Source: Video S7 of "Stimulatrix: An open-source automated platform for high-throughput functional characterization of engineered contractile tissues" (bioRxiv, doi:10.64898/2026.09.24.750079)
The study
The authors grow engineered human cardiac or skeletal muscle tissues anchored between two silicone (PDMS) pillars, one rigid and one flexible, in 12-well plates. A motorised digital microscope inside the incubator films them from below. Displacement of the flexible pillar is converted to contractile force.

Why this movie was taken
It is an example of the manual annotation used as ground truth for checking automated pillar tracking (deep-learning segmentation and optical flow). It is a single-panel colour view without fluorescent markers. The yellow outline is not part of the specimen: it is the ellipse a person fitted to the pillar, independently in every frame, to give its centre and size. A frame number is printed at top left (0 to 226). Frame interval and scale are not given. The text does not say whether this tissue is cardiac or skeletal, or whether it was electrically stimulated or treated with a drug.

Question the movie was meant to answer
Where is the pillar in each frame as judged by eye, and does its position change over the recording, and if so how?

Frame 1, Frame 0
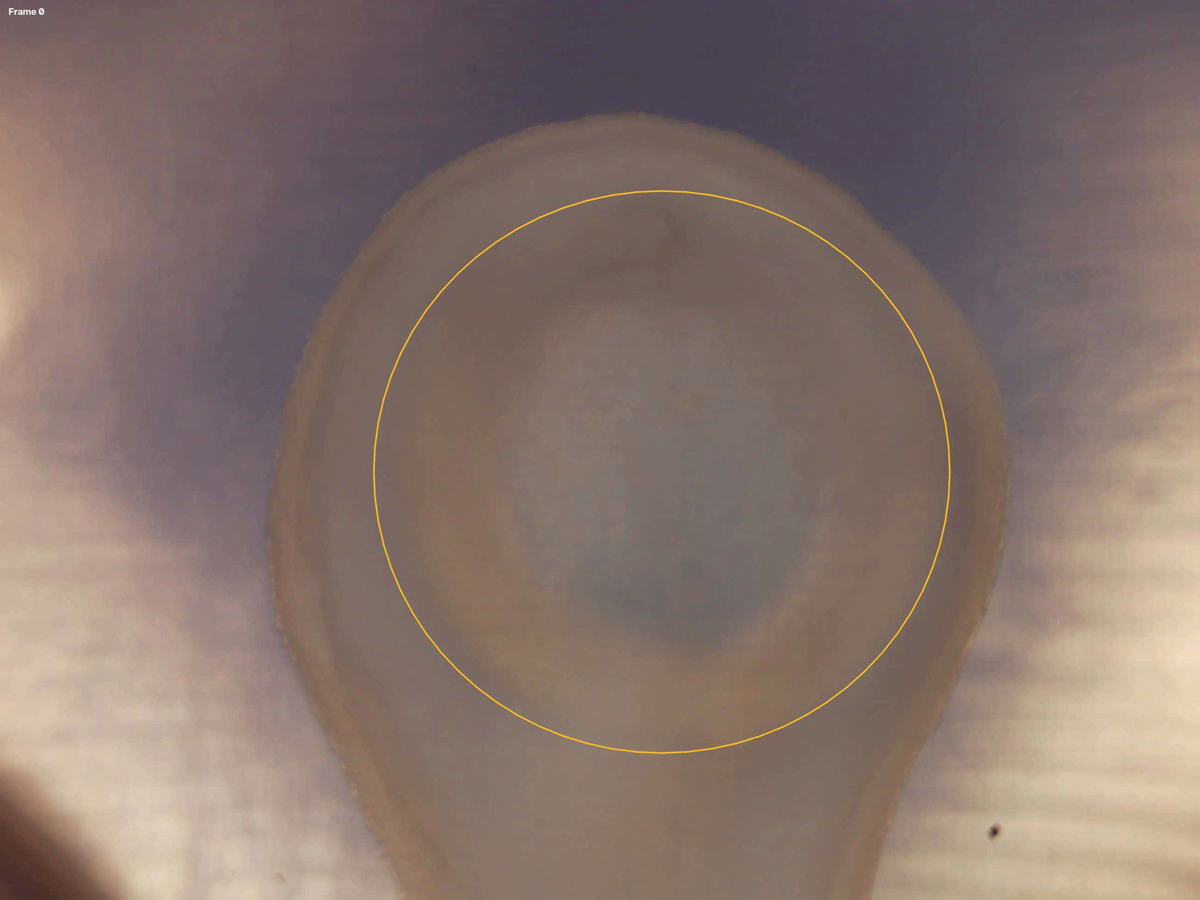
An engineered human muscle tissue wraps the end of a silicone pillar and tapers into a band that leaves the view, presumably toward the second pillar. The smooth, continuous margin and narrowing shoulders suggest that the cells have compacted their matrix into one cohesive body; in such tissues, cells pulling on a hydrogel shrink it around the posts and align along the axis between them. The pillar lies within the annotated ellipse, its paler centre ringed by denser-looking material, though contrast here comes only from transmitted light, so individual cells and sarcomeres are not resolved.

In cardiac and skeletal muscle alike, an action potential raises cytosolic calcium, myosin pulls on actin, and the tissue shortens; calcium reuptake then lets it relax. Here shortening should bend a flexible pillar along the band toward its partner, and the pillar's elasticity should restore it, so displacement reports force. The view is probably of the flexible pillar, since that is the one tracked.

The tissue is intact and anchored, with no visible tear or slippage. Whether it is resting or mid-contraction cannot be told from one frame: this position is only a reference, and steady baseline tension may already be bending the pillar.

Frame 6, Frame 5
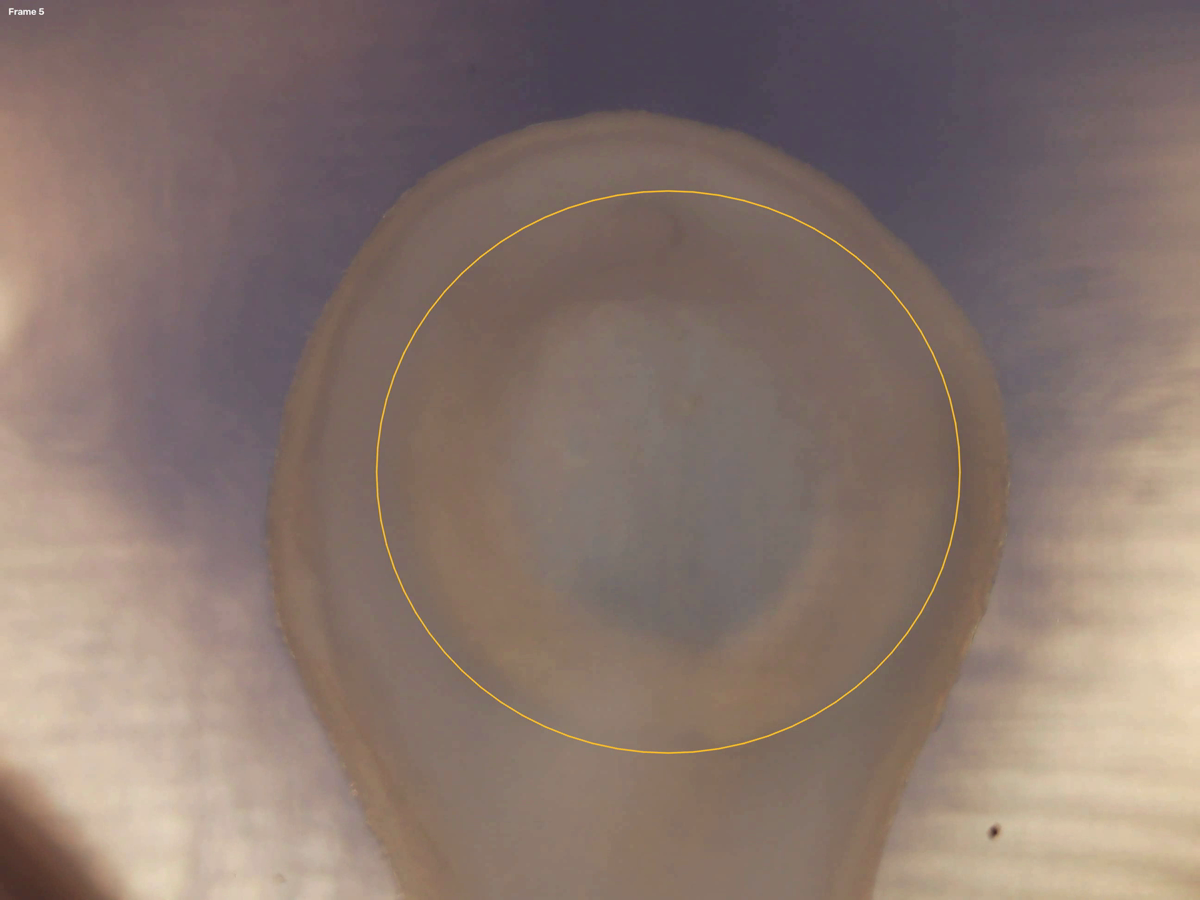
The muscle tissue shows no new twitch in this interval, but it is probably finishing a relaxation. Its outer cap settles away from the band over frames 0 to 3, by about half a percent of the pillar's diameter, and then holds still; the pale pillar centre creeps the same way by less, while debris beside the tissue stays put. The movement is tiny but several times the frame-to-frame noise, and it slows and stops within three frames, which steady drift would not do. That direction and shape are expected when the last cross-bridges detach and the pillar's elasticity pulls the tissue back out. With no frame interval its true speed cannot be judged.

The fitted ellipse does not record this creep: its ends along the band axis hold still, while it widens and its centre shifts sideways, across the pulling direction. The tissue does not follow sideways, so this is probably annotator variation at a blurred pillar edge rather than a force on the pillar. The tissue remains wrapped around its anchor, with no slippage, so frames 3 to 5 make a better resting reference than frame 0.

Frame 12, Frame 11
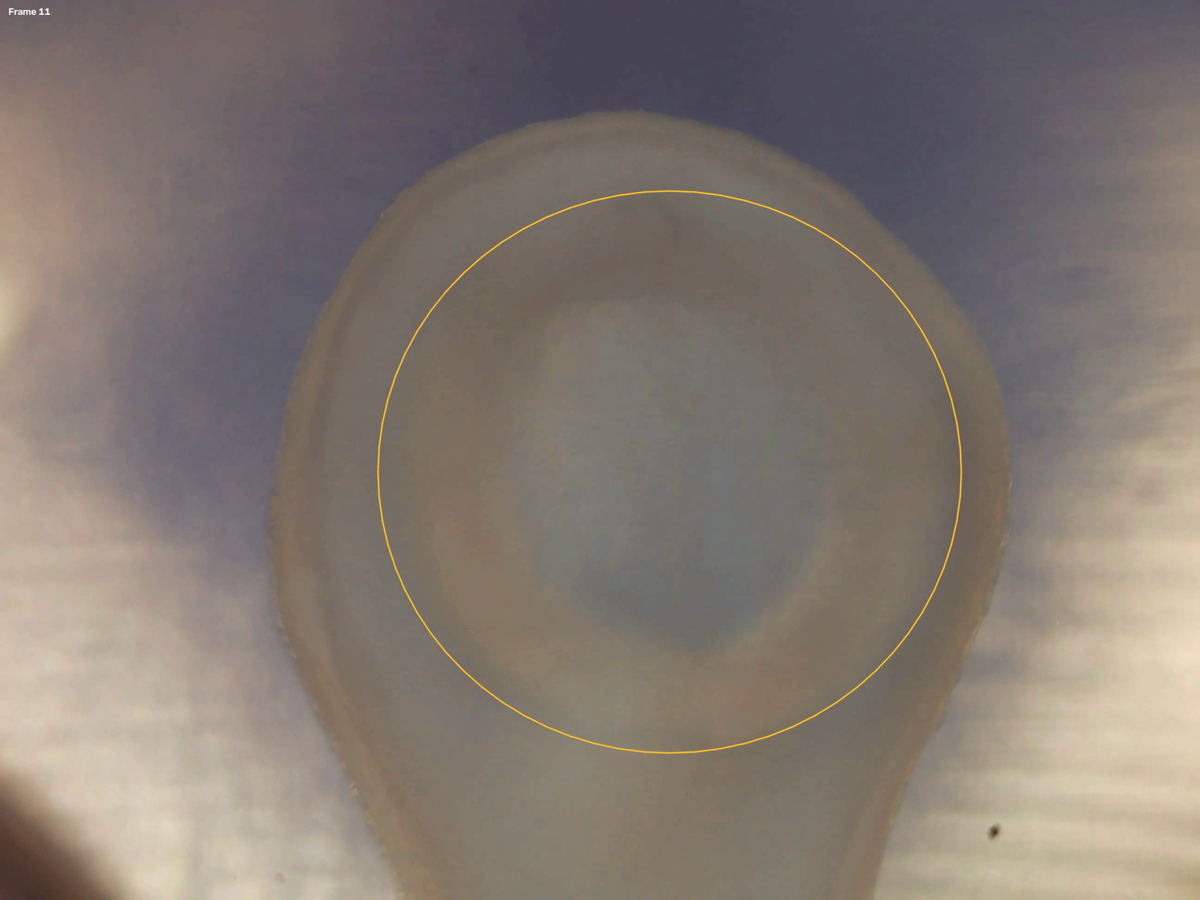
The muscle tissue stays mechanically quiet, with no shortening along the band. Its outer cap, the pale pillar centre and the flanks hold their positions along the pulling axis, and the fitted ellipse keeps its size. The faint outward creep at the start does not continue, which fits a relaxation that had ended by about frame 3. The tissue and ellipse may sit a hair to one side, but a shift this small, across the pulling direction, is not evidence of contraction.

Steady position suggests that the pillar's elastic recoil is balanced by whatever resting tension the tissue carries, probably from passive matrix stiffness and cell tone. This would fit a pause between twitches, with cytosolic calcium low and few cross-bridges cycling, although a sustained contraction could also hold the pillar still. The overall tint change is probably camera colour adjustment, not a change in the tissue.

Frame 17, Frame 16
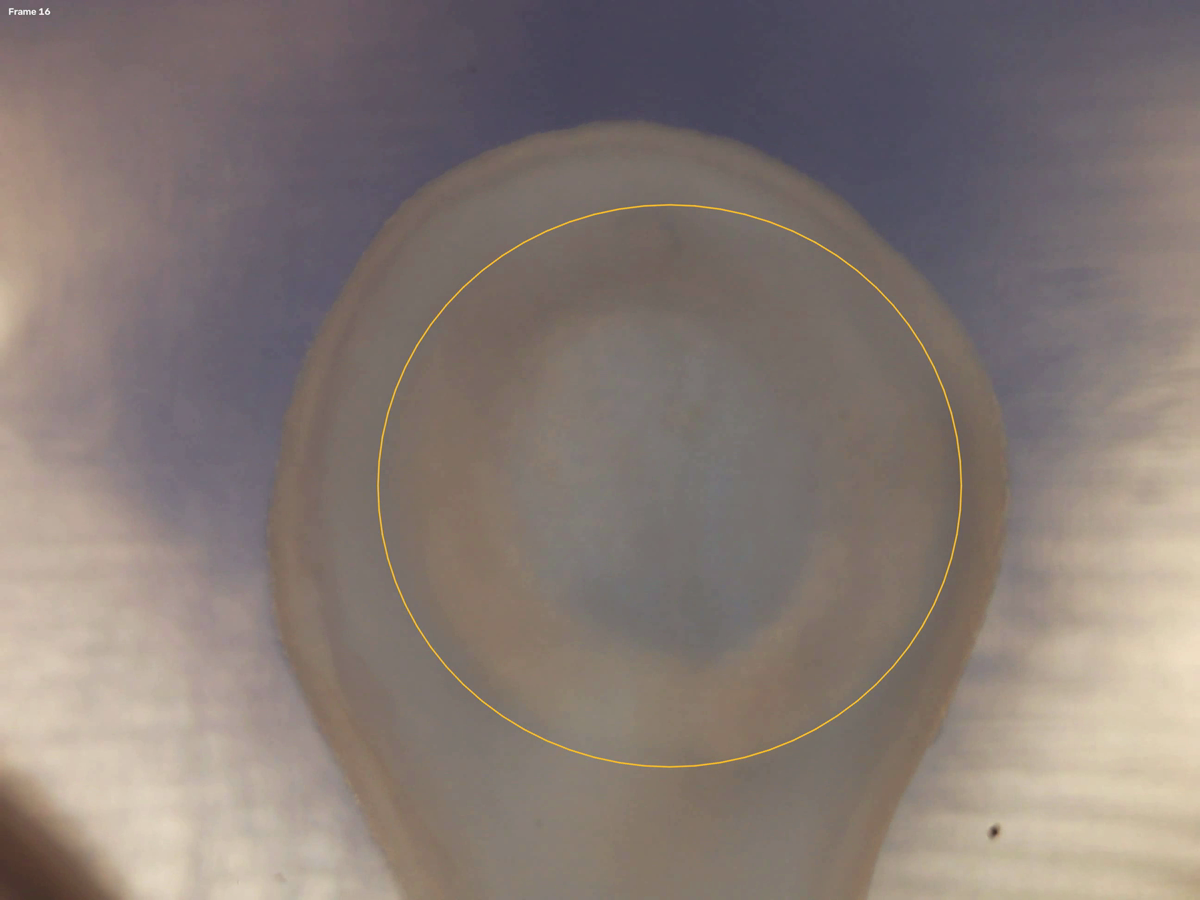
The muscle tissue has begun to contract and is pulling the pillar along the band, toward its presumed partner. Pillar and tissue hold still through frame 14, move slightly by 15 and clearly further by 16. The outer cap, the pale pillar centre and the ellipse all advance together while the debris beside the tissue stays put, so this is neither stage drift nor annotator variation. The ellipse keeps its size, so the pillar is displaced rather than visibly deformed, and the cap moving with it argues against slippage.

The abrupt start after rest fits a twitch: an action potential probably raised cytosolic calcium, exposing actin to myosin, and tension rose fast enough to bend the pillar against its elastic recoil. Whether the trigger was spontaneous or electrical cannot be told. The earlier stillness now reads better as a pause at baseline than as a sustained contraction. No peak is evident yet, as the last step is the largest.

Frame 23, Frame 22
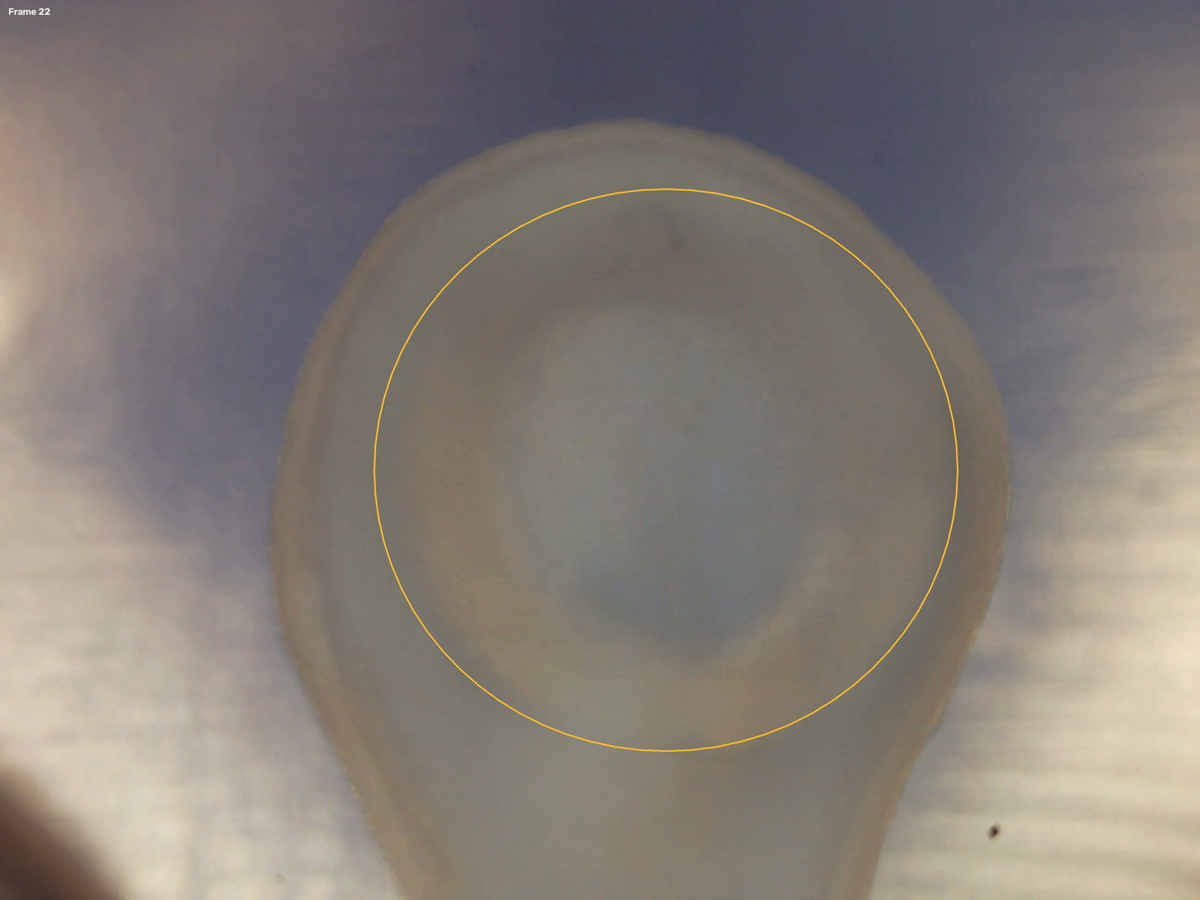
The muscle tissue completes its pull and is now relaxing, so the contraction that began near frame 15 is a brief twitch rather than a sustained one. The outer cap and pillar move further along the band through frame 18, nearly stall by 19, then reverse from 20. At its farthest the cap has travelled about 7% of the pillar's diameter. By 22 the cap is back at about its frame 16 position and still retreating, so relaxation is incomplete. Cap and pale centre travel out and back together, so the tissue keeps its grip.

The turning point marks peak force, when active tension balances the bent pillar's elastic recoil. Cytosolic calcium has probably since been pumped back into the sarcoplasmic reticulum; as cross-bridges detach, the pillar's stored energy re-stretches the tissue. The lack of a long hold argues against fused tetanus, but does not separate cardiac from skeletal muscle.

The ellipse now sits further outward than at 16, by about twice as much as the pale centre does, and the cap has barely passed its position then; this mismatch is probably annotator variation.

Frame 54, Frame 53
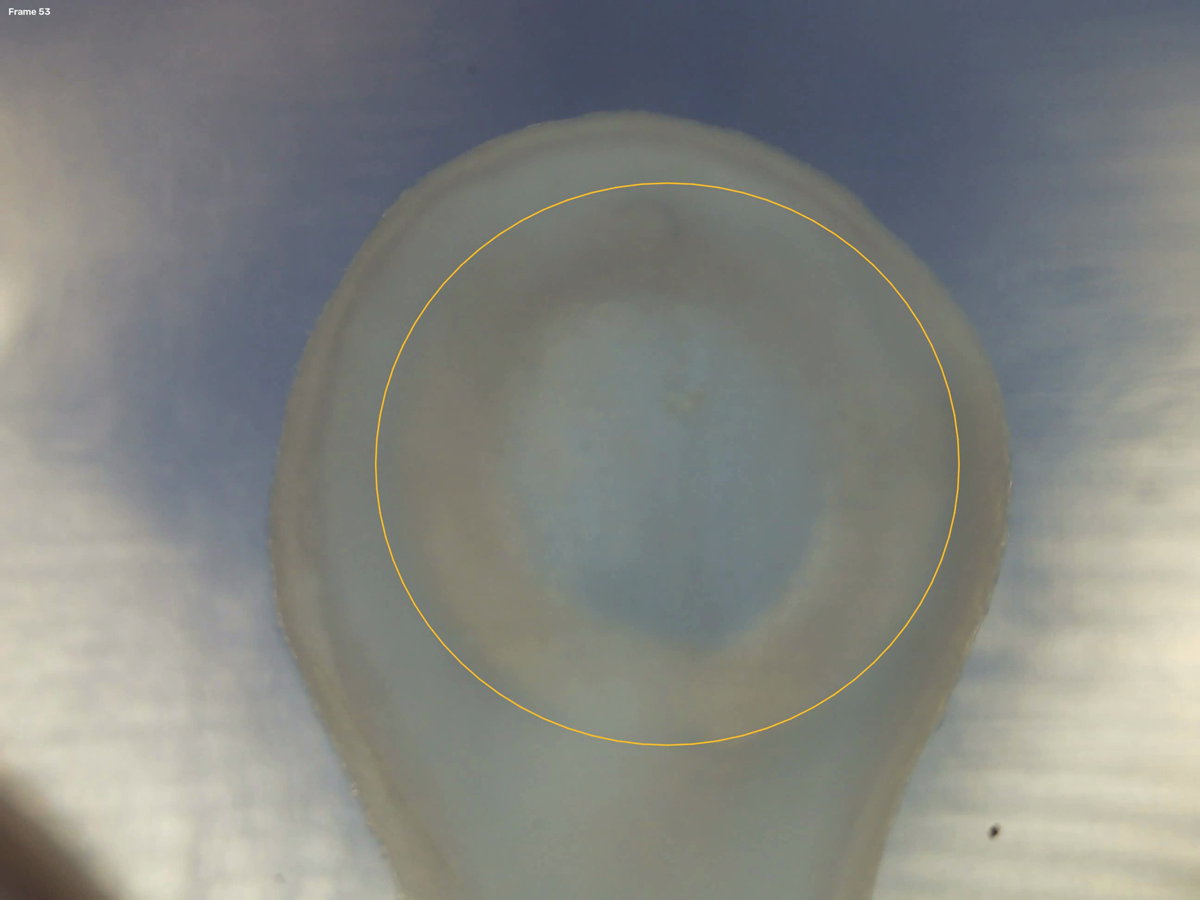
The muscle tissue relaxes fully and then twitches again, so it is contracting repeatedly. Cap and pillar are back at rest by about frame 27 and stay there through 37. They start inward at 38, are about halfway by 40 and farthest in near 42, are nearly three quarters back by 45, and rest again from 48 to 53. The two twitches move the cap almost equally far, and the resting position is the same before and after, so the pillar recoils elastically, with no detectable slippage or build-up of residual tension.

Return to baseline between beats suggests that calcium is cleared and most cross-bridges detach before the next activation, which argues against twitches summing toward tetanus. Peaks near 19 and 42 put the beats 23 frames apart; one interval cannot establish regularity. Cardiac pacemaking or electrical stimulation of either muscle type would fit; young engineered skeletal muscle can also twitch spontaneously [PMC4337710].

Extrapolated back, that spacing would place an earlier twitch about four frames before the recording, and the tail of this relaxation matches the creep at frames 0–3 in size and shape.

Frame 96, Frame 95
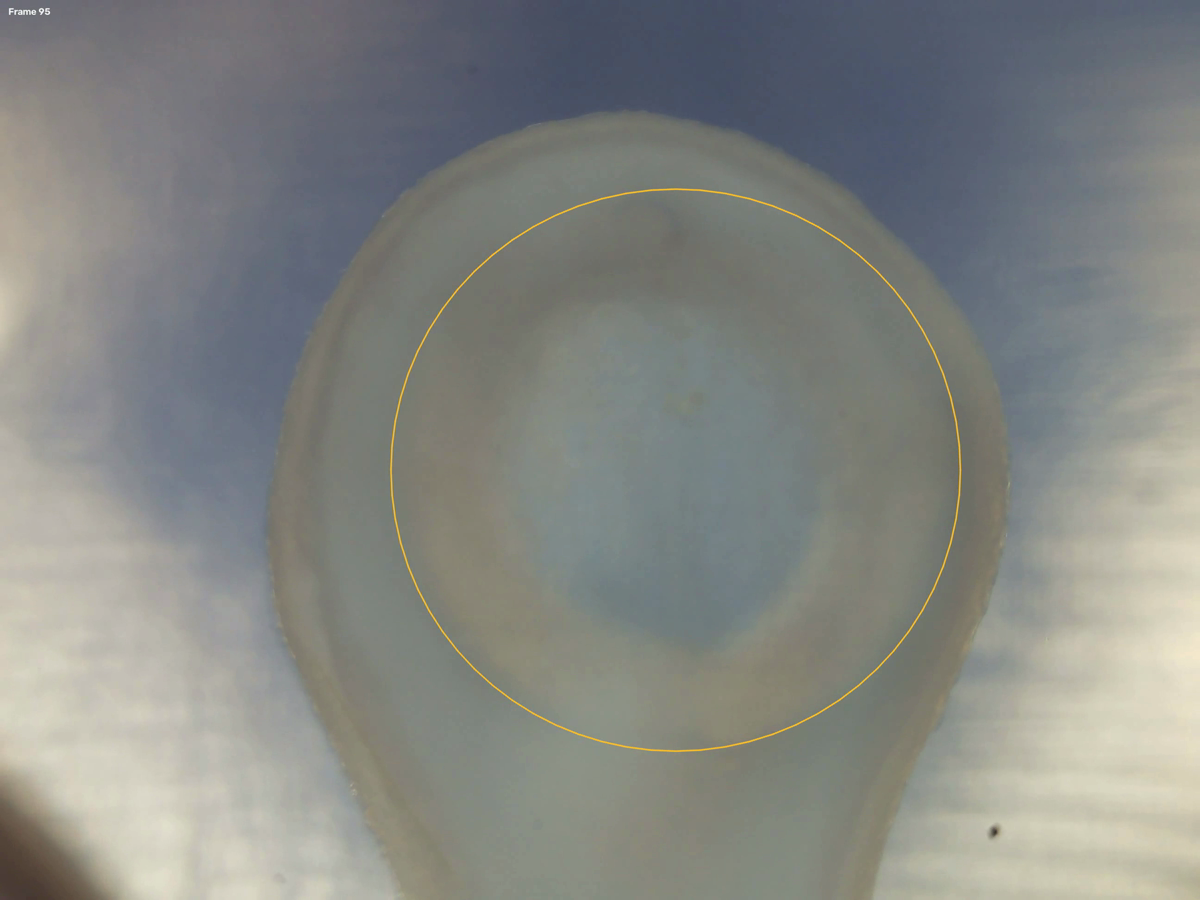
The muscle tissue beats once more after a long pause, so its timing does not follow a simple rhythm of one beat every 23 frames. Cap and pillar stay at rest from 53 to 75, start inward at 76, are well along the band by 78 and farthest near 80. They are retreating by 81, more than halfway back by 82, almost recovered by 84, and at rest from 85 to 95. The gap from the beat at 42 is about 38 frames, with no twitch in between. A single skipped beat under fixed pacing would have doubled the interval to about 46, so the rhythm was probably reset or the trigger itself was irregular; variable spontaneous pacing and irregular stimulation both fit, as would uneven frame capture at rest.

Rapid pull and full recoil again suggest brief calcium release and effective reuptake. The twitch after the pause moves the cap no farther than the earlier ones, so the longer rest did not visibly boost force. The cap and pale centre match their frame 53 positions, so there is no visible slippage or added resting tension. The ellipse is slightly narrower and nearer the band, probably annotation scatter.

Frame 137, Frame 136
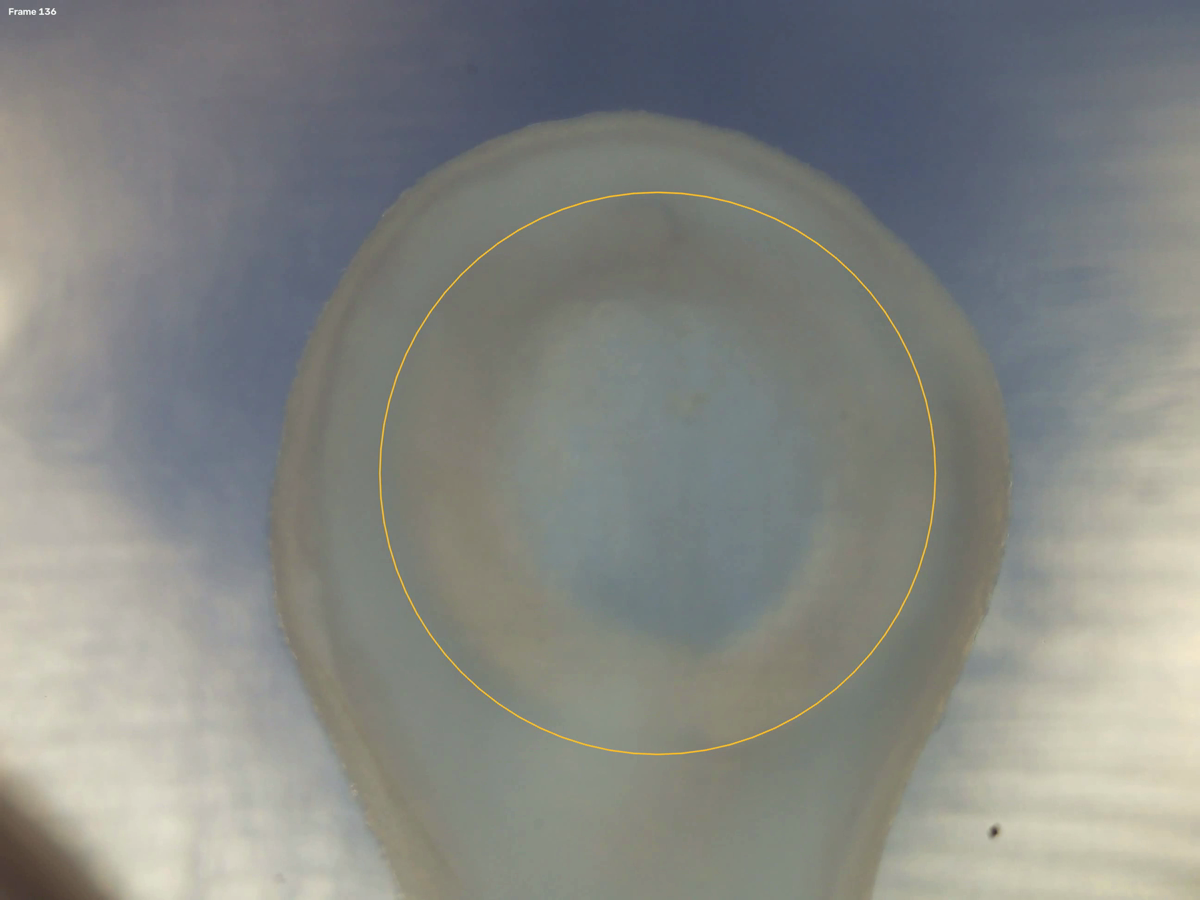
The muscle tissue twitches twice in this interval and recovers fully each time, so its contractile machinery and anchorage look unchanged. In the first beat cap and pillar start inward at 98–99, are farthest along the band near 102 and are back at rest by about 108. They rest through 120, start inward again at 121, peak near 125, are mostly back by 129 and rest from 131 to 136. Both pulls move the cap as far as before. A sharp pull with recoil over a few frames again fits brief calcium release and prompt reuptake, the bent pillar re-stretching the tissue as cross-bridges detach.

Peaks at 80, 102 and 125 are 22–23 frames apart, the same as the spacing between the first two beats. The tissue has therefore returned to its usual interval straight after the long pause, without gradual slowing or speeding up. A regular trigger interrupted by a pause fits, but whether it is spontaneous or electrical remains open.

Cap and pale centre match frame 95, showing no slippage or added resting tension. The ellipse is narrower and shifted sideways, but the tissue does not follow, so this is probably annotation scatter.

